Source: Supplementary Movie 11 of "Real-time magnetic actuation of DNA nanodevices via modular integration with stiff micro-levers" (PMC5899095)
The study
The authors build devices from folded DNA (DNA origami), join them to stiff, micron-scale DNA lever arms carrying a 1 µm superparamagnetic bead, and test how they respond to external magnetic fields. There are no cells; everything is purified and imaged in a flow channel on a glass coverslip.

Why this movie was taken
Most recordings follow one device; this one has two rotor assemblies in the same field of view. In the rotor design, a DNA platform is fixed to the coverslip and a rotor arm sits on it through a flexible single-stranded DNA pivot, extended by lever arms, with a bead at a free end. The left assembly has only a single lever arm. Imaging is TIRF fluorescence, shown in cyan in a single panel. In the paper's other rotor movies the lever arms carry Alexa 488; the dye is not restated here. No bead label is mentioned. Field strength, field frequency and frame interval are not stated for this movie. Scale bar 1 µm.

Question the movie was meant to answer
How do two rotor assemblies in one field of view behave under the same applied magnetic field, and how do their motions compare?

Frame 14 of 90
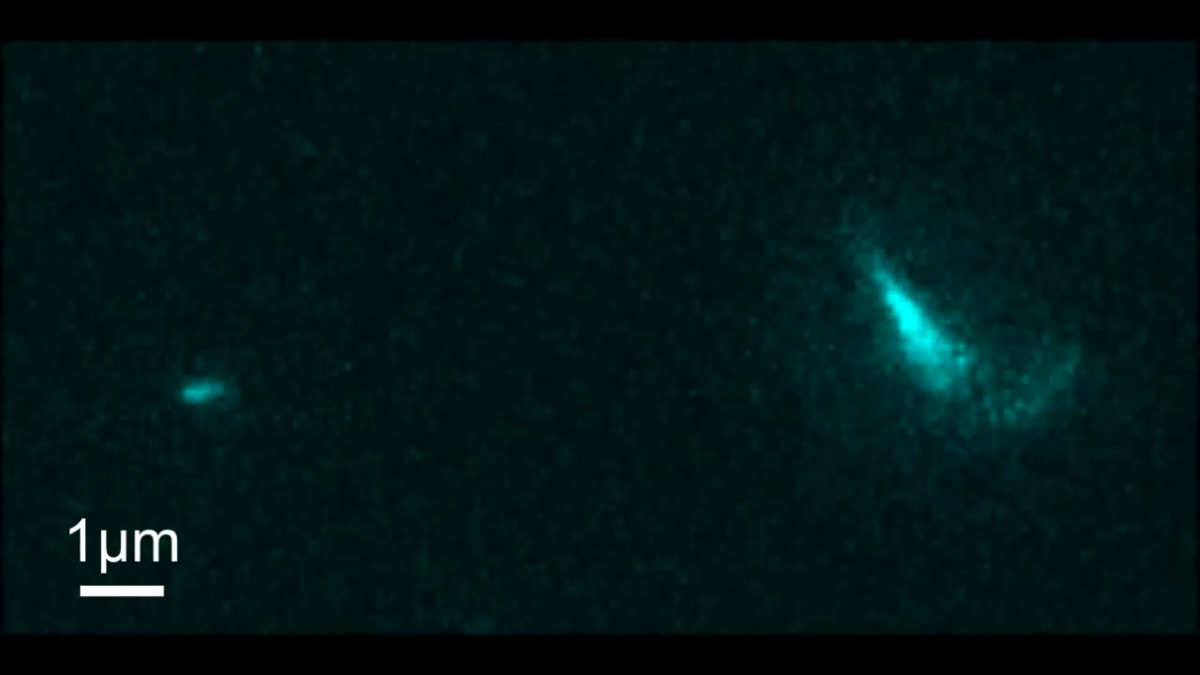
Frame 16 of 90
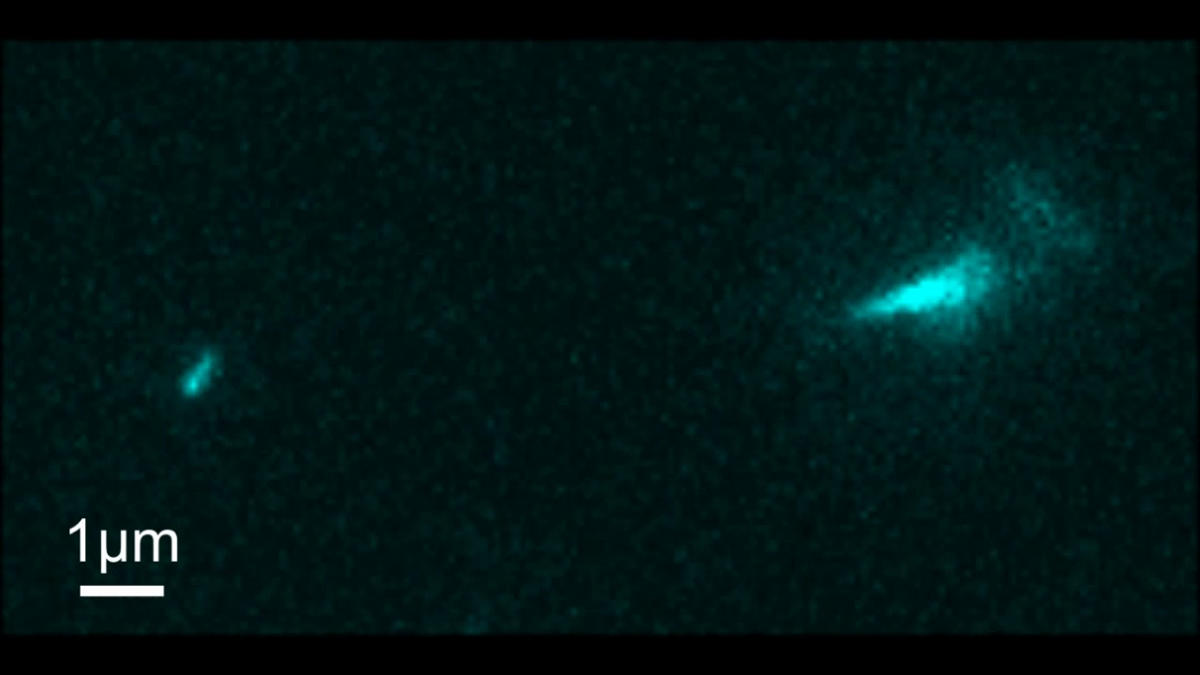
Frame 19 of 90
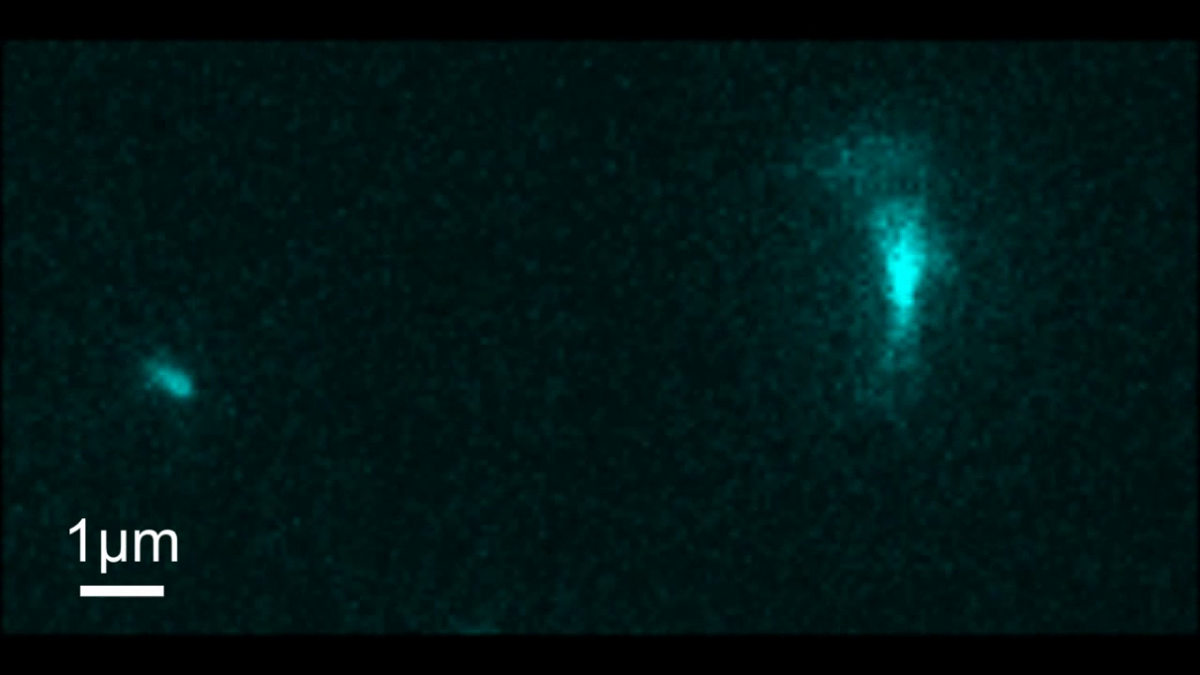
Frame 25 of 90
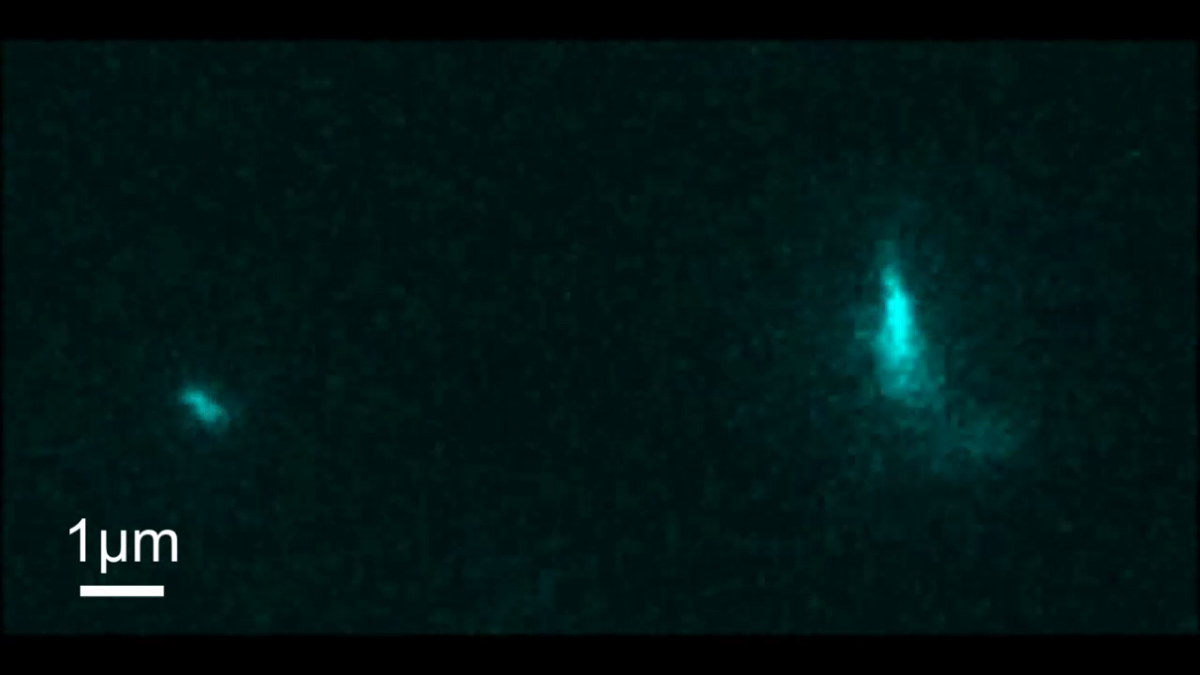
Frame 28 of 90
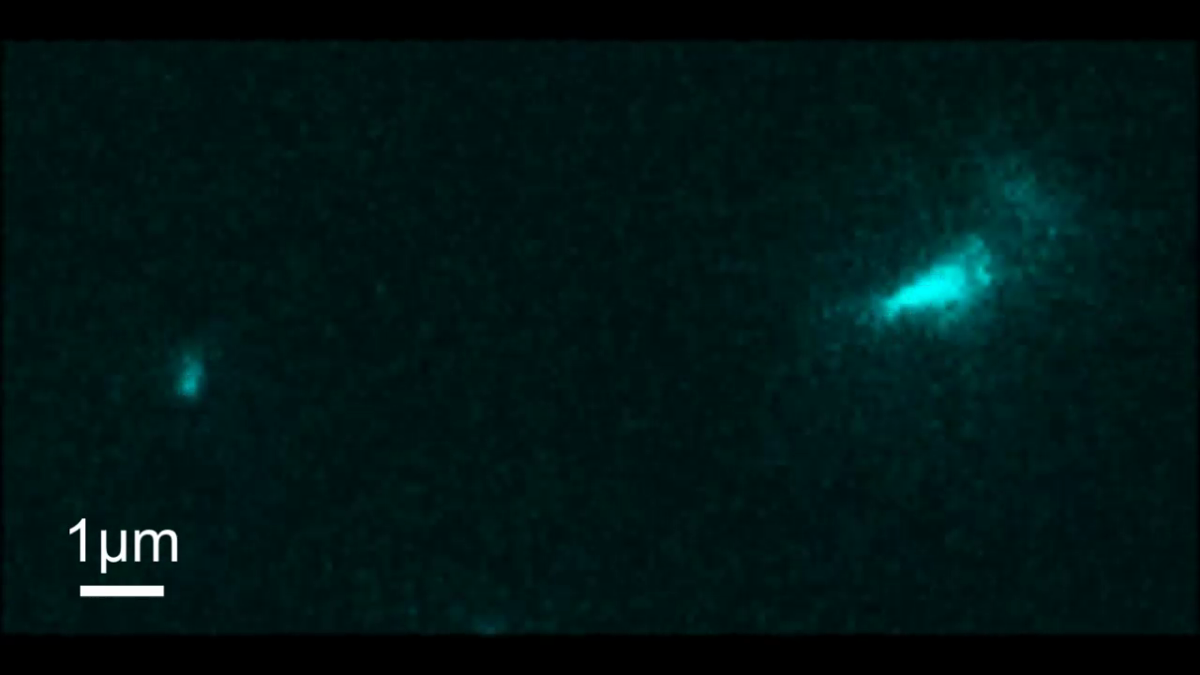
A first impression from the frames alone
The tail can be sharp while the other end of the same arm is a broad fan, so sweep during the exposure cannot explain the whole shape. Seen: in frame 46, and less strikingly in 11, 58 and 81, the tail is a thin line reaching at least as far from the apparent pivot as the broad end, which is much wider. A rigid arm sweeping about one pivot during an exposure should smear both ends through the same angle. A sweep near the 36-37° per-image step would widen a tail tip more than 1 µm out far beyond what is visible. This weakens the summary's reading that the broad end is mostly exposure sweep. Inference: the tail may move separately from the bead-side lever, through a loose joint or by brief contact with the glass, or the broad end may be several levers, out-of-focus dye or bead-related glow. All the sharp-tail frames have the broad end on the far side, with the tail over a similar patch of glass. That would fit intermittent contact there, or the tail lying closest to the glass. Frame 23, at a similar heading, has only a short, diffuse tail, so this does not happen every turn.

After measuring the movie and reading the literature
Rotor's free tail sometimes escapes the motion smear
In 4 of 74 distinct images the free end of one spinning DNA arm is much sharper than a rigid arm turning through the whole frame interval would allow, while the magnet-bearing end stays broad; why is untested.

What is not known comes first: exposure time is unstated, and the decisive tests (strobed light, several exposures, altered glass coating) cannot be run on this file. The cause is therefore untested, and the claim concerns one rotor.

A DNA arm driven by a magnetic bead should turn like a stick pinned near its middle (Fig. 2b). If the shutter stays open, both halves should smear through the same angle. The reader saw images in which the free tail is a thin line while the bead half is a broad wedge.

This is real for frames 46 and 81 but weak for 11 and 58. In the 74 distinct images the bead half turns 36.7 degrees per image about a stable pivot, and sharp tails reach about 1.3 um. Frame 46 has a tail of 20 degrees against 39 for the bead half; frame 81, 25 against 40. A rod swept a full step, with noise, curvature and halo, would read 35-44 at that brightness. Four of 74 tails are at or below 28 degrees and no bead half is at or below 31. In contrast, frame 11 reads 33 against 43 one way and 52 against 44 another.

Sweep still matters: the fan grows with drive speed in Movie 2, and both ends widen with step in Movie 6. So sweep explains much of the shape but not the sharpest tails, as the reader's title says.

I favour a tail that flexes relative to the bead half. Tail and bead widths are uncorrelated here. Against this, the two ends do covary in Movies 5 and 6, where no tail at or below 28 degrees was found in 101 and 98 fast images. A bare lever should also relax too fast (estimate), and the angle scatter that resembles thermal bending depends on the chosen pivot.

A glass-contact account is close behind. Five of the eight sharpest tails lie in one 75-degree sector holding 14 of 74 images, and the tail advances less around them (p 0.016). But allowing for choice of sector gives p 0.07-0.15, and narrowness does not track slow advance overall. Bead glow with a short exposure also remains possible.

The paper does not report this. The nearest opened paper describes rotor-surface landscapes from one tracked tip. What is left is a small caveat to 'nearly rigid' coupling, seen in one assembly.

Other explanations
(a) Intermittent grip or close approach of the tail over one patch of glass: about 30%, raised on re-checking. FOR: 3 of 4 tails at or below 28 deg and 5 of 8 at or below 31 lie in headings 0-75, a sector holding 14 of 74 images (p 0.020, 0.005, sector chosen post hoc); the tail's two-step advance around the 8 sharp images is lower than in the rest (rest median 72.5; p 0.016) while the bead's looks normal; tail-bead angle correlates one turn apart (0.29). The paper suggests lever/bead-surface interaction in rotors. AGAINST: correcting for choice of sector gives p 0.15 and 0.07; sharp tails also at 106, 163 and 270 deg; 9 of 14 images in the sector are not sharp; over all images width does not track slow tail advance (rho 0.04, p 0.77); no clear catch-up jump (34-38 deg after 46, 22, 81).
(b) Short exposure, bead side broad from bead glow, height above the evanescent field or defocus: about 18%. FOR: dim lobe at r 120-180 px is bead-sized; bead-side width is nearly constant and, in Movie 5, does not follow step (rho -0.01); Movie 6's bead end is a round glow. AGAINST: most tails are not sharp (median 46.5), and fans grow with step in Movies 2 and 6.
(c) Rigid straight or curved rod swept the full step: under 4% for frame 46 (simulation); still adequate for frames 11 and 58.
(d) Several levers or extra dye on the bead side: about 2%; untested, does not explain variable tails.
(e) Codec, duplicates or saturation: about 1% for the key frames.

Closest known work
Nearest: PMC13579214, Magnetic DNA Origami Nanorotors (opened). Same: magnetically rotated DNA origami on glass, with phase slips and a rugged rotor-surface energy landscape. Different: one labelled tip tracked at 5 ms, no comparison of two ends. Left as new: only that in one assembly the free end was sharper than a rigid sweep allows in 4/74 images.
PMC5899095 (source, opened): stiffness, bead fluctuation, possible surface interaction; no end-to-end comparison.
PMC11066961 (opened): electrically driven origami rotors with preferred angles; tip tracked at 5 ms.
PMC8875184 (opened): theory of hinged or semiflexible filaments with a magnetic bead, not rotating.
PMC9494703 (opened): review, restates the source.

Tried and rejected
Pivot error up to 8 px: does not remove frame 46, but does change the angle scatter (8-16 deg). Noise, dimness, curvature, weak halo: do not yield 20-28 deg at these brightnesses from a 36.6 deg sweep. See-saw tilt: bead and tail brightness anti-correlate (rho -0.41), but both ends are brighter when pointing right and this nearly vanishes (18% to 3%, 13% to 6%) with an 8 px pivot shift, so it is likely centring or illumination. Dwell linked to narrowness in Movie 6 (rho 0.62) but not in Movie 5 (0.11, p 0.28) or the main movie (0.06, p 0.63); pivot miscentring can also create it, so not used. My earlier statement that there is no stall signature was too strong and is withdrawn.

